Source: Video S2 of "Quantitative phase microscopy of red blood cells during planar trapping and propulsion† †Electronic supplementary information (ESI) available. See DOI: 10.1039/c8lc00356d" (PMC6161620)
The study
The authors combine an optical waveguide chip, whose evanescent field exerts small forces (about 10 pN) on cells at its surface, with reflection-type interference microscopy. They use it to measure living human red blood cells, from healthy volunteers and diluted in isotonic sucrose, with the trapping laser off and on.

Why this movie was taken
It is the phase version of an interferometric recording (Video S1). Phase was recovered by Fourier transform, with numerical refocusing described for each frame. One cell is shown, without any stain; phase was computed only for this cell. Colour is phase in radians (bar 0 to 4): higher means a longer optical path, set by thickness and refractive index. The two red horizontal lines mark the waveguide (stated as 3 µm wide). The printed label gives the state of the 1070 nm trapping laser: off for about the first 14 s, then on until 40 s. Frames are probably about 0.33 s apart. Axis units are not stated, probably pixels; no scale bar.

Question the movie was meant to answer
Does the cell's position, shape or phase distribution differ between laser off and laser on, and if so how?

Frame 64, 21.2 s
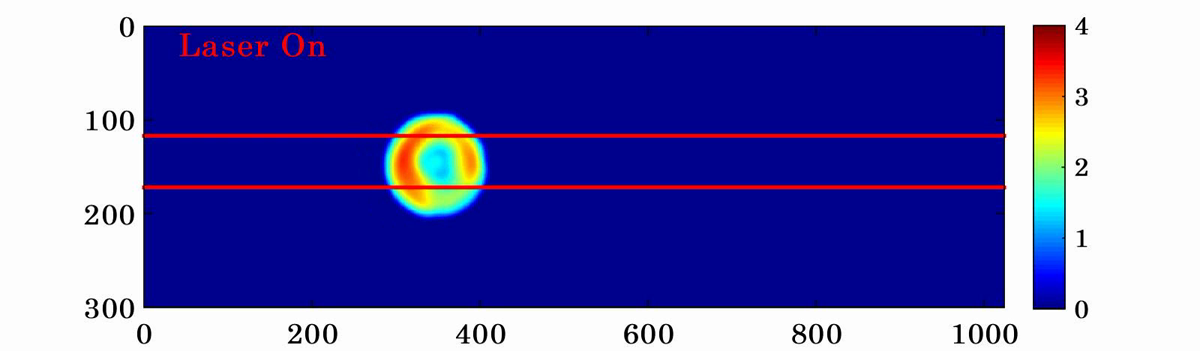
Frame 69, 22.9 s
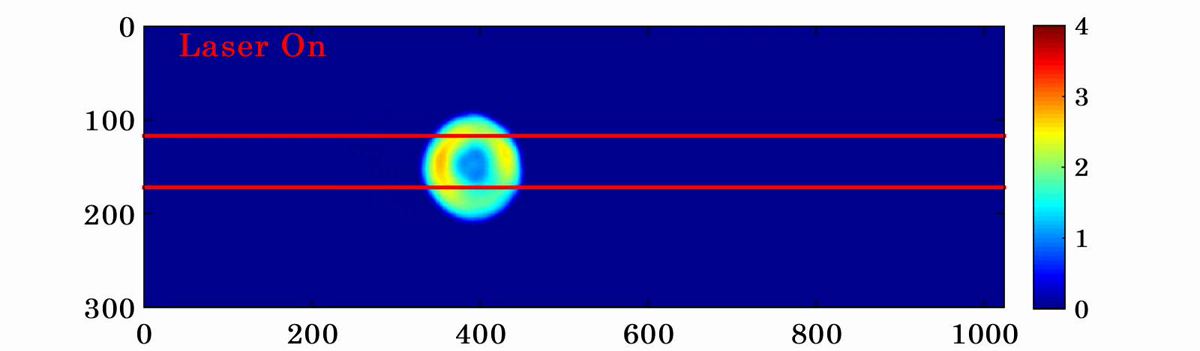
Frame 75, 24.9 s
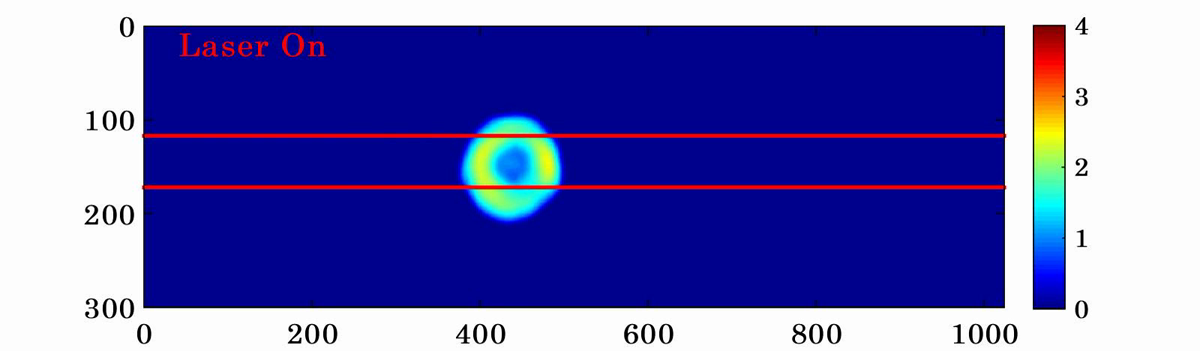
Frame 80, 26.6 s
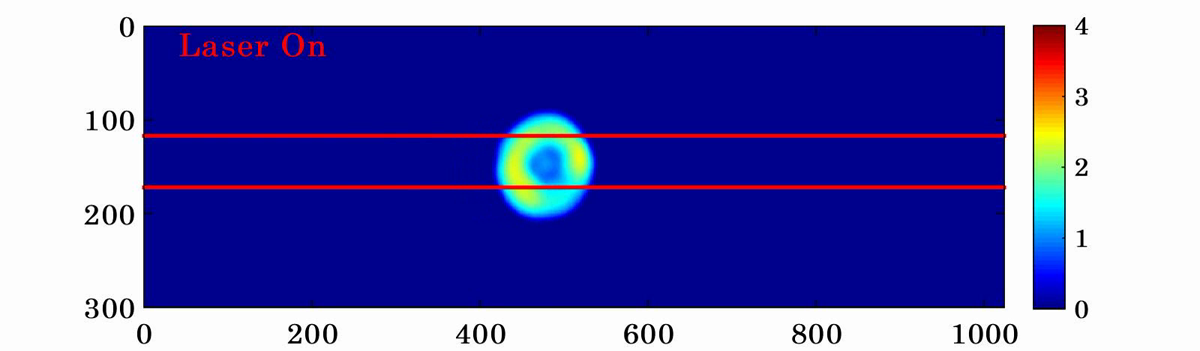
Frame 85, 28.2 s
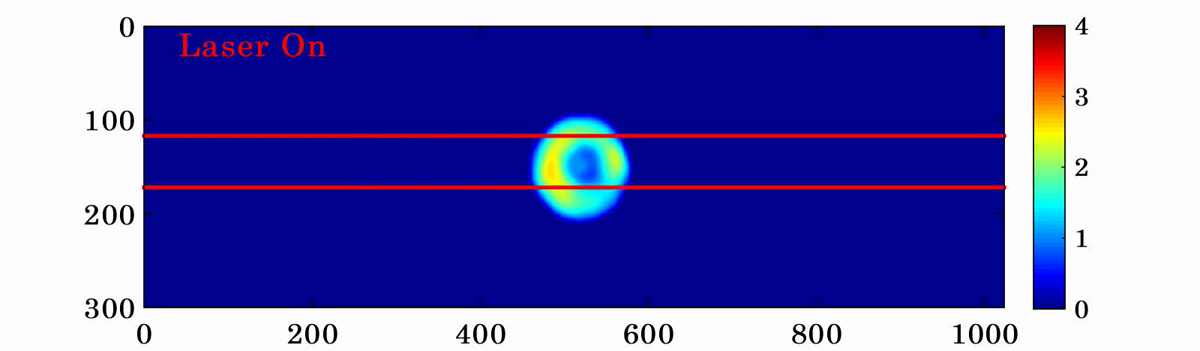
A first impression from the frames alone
The cell loses a large share of its phase during propulsion and does not regain it. Frames: the rim-to-dimple difference falls from about 2.7 rad with the laser off to about 1.5-1.7 rad in mid-run and about 1.1 rad at 39-40 s, while the outline ends near its starting size. A uniform offset cannot lower this difference. Per the notes, the companion interferogram read at one fixed focus repeats the loss (summed phase down roughly 40%, mostly 21-31 s), and an off-guide neighbour also dims after laser-on. Established: summed phase of an intact red cell scales mainly with its haemoglobin and should stay constant whatever its shape. Inference: the options are a drifting measurement scale or coherence/fringe contrast, heating of the medium, a focus change as the cell sits lower, or true loss of refractive contrast. The neighbour's loss favours a shared, non-cellular cause, but the size is too large to ignore.

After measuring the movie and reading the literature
Red cell's phase loss is probably optical artefact
A red blood cell pushed along a light-guiding chip seems to lose a third to a half of its optical thickness, but all four untrapped cells in the same recording fade too as the background under them brightens, so the loss probably comes mostly from a changing optical background and not from the cell losing contents.

A red cell that keeps its haemoglobin should keep nearly all its summed optical path whatever its shape. That is why this cell, dimming as light drives it along the guide, deserved a check.

The dimming is there, in one cell. Rim-to-dimple difference falls from 2.28 rad with the laser off to 1.09 in mid-run and 0.94 at the end. My refocused reconstruction from the raw interferogram gives 3.09 to 1.38 rad, and a sum 33% lower. The total, however, rises above its starting value twice, then falls 45% between two frames. That is an offset in the reconstruction, not biology.

What should be said first is what is missing. There is no bead, no haemoglobin absorption and no second laser cycle, so cause is untested. No cell sat on a steady background. The trapped cell itself does not follow the simple rule below: its absolute scatter rises.

The best evidence is four cells that never ride the guide. All four fade once normalised to the background beneath them, by 2.3 to 11-fold. The light they scatter in absolute units changes much less, from a 24% fall to a 28% rise, while that background brightens 1.7 to 2.6-fold. Slopes of normalised energy against background are -2.02, -1.67, -2.22 and -2.41, near the -2 expected if the reference changed and the cell did not. Within single laser periods the slopes scatter widely. Under one neighbour the background starts rising at frames 39-42, as the label turns on.

For the trapped cell the link is inferred. At frame 61 its rim is 1.66 times brighter than background. Adding one constant coherent field to each of four laser-off frames reproduces the final rim, contrast and sum. Subtracting a fitted offset restores frames 97-120, but this fit depends on focus, fails in frames 51-83 and failed its true-loss control. I put a changing background as main cause at about 70%, in this recording only.

The paper already plots the loss: maximum phase 3.59 to 2.24 rad, volume down 28%, maximum phase falling in 8 of 9 experiments. Its second series also fades late. It reads this as pressing, redistribution and efflux. Water efflux alone would barely lower summed phase. Early flattening may be real, and modest haemoglobin leakage at the end is not excluded. What is new here is only the off-guide check. Beads or resting cells beside the guide, with absorption, would settle it.

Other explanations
Volume loss at constant refractive index (paper's reading): about 5%. For: Figs 5, 7b, 8. Against: water loss alone concentrates haemoglobin and barely changes summed phase here (established); 4 of 4 untrapped cells fade too; a 45% one-frame step.

True haemoglobin leakage: about 8% as main cause. For: contrast never recovers; the trapped cell's final normalised energy (about 9) lies between the additive (10-13) and true-loss (6.3-7.5) predictions; the top neighbour's absolute energy falls 24%. Against: absolute scatter does not fall much in 3 of 4 neighbours, and the trapped cell's rises. Untested: no absorption record.

Redistribution by flattening: real in part, about 12% as main cause. For: wider outline and lower contrast at frames 42-62 without a lower total. Against: it conserves summed phase, so cannot give the late drop.

Focus change alone: about 3%. Best focus moves -3.5 -> -5 -> -2 um, but the raw late loss persists at -5 to -2 um.

Fringe visibility loss or infrared leakage: under 2%. Modulation rises or stays near 0.7; incoherent infrared adds only to DC.

Colour saturation: rejected; it understates the loss. Heating of medium: size implausible from established thermo-optic values; not measured.

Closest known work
Nearest: PMC6161620 (source, opened). Same cell and loss, read as 28% volume loss. Left as new: only the check that 4 of 4 off-guide cells in its own Video S1 fade too, with absolute scatter far more stable.
PMC6885519 (opened in excerpts): states optical volume is invariant to red-cell orientation; squeezing RAISED it in a high-index medium. Opposite sign, other force.
PMC4834482 (opened in excerpts): true 33% optical-volume loss with haemoglobin fall in malaria, over a parasite cycle, backed by absorption.
PMC13742288 (opened in excerpts): back-scattering holography distorted by depth-dependent interference and parasitic reflections; related class of error, on beads.
PMC2861675, PMC10097772 (search abstracts only): red cells in near-infrared tweezers; haemoglobin expulsion after electroporation. Leads only.

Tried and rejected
Summed phase at fixed refocus planes: unwrapping jumps and plane dependence.
Direct neighbour phase: ambiguous by 2 pi in the lower cell; replaced by defocus-invariant scattered energy.
Additive field matched to the FULL rise of background amplitude: overshoots (best-match contrast 0.7-0.95), so part of the trapped cell's background rise is uneven illumination.
Trapped cell's own energy-versus-background relation: slope -0.83, r = -0.57, not -2.
Offset fit: unusable in frames 51-83; at frames 101 and 109 a 1 um focus change alters contrast from above 3 to about 0.4 rad; true-loss control failed.
Right-hand cell intended as a steady-background negative control: its background also rose (15.5 -> 29.2), so no cell with constant background was available.
Scale 0.054 um per pixel inferred from figure scale bar and 3 um guide.

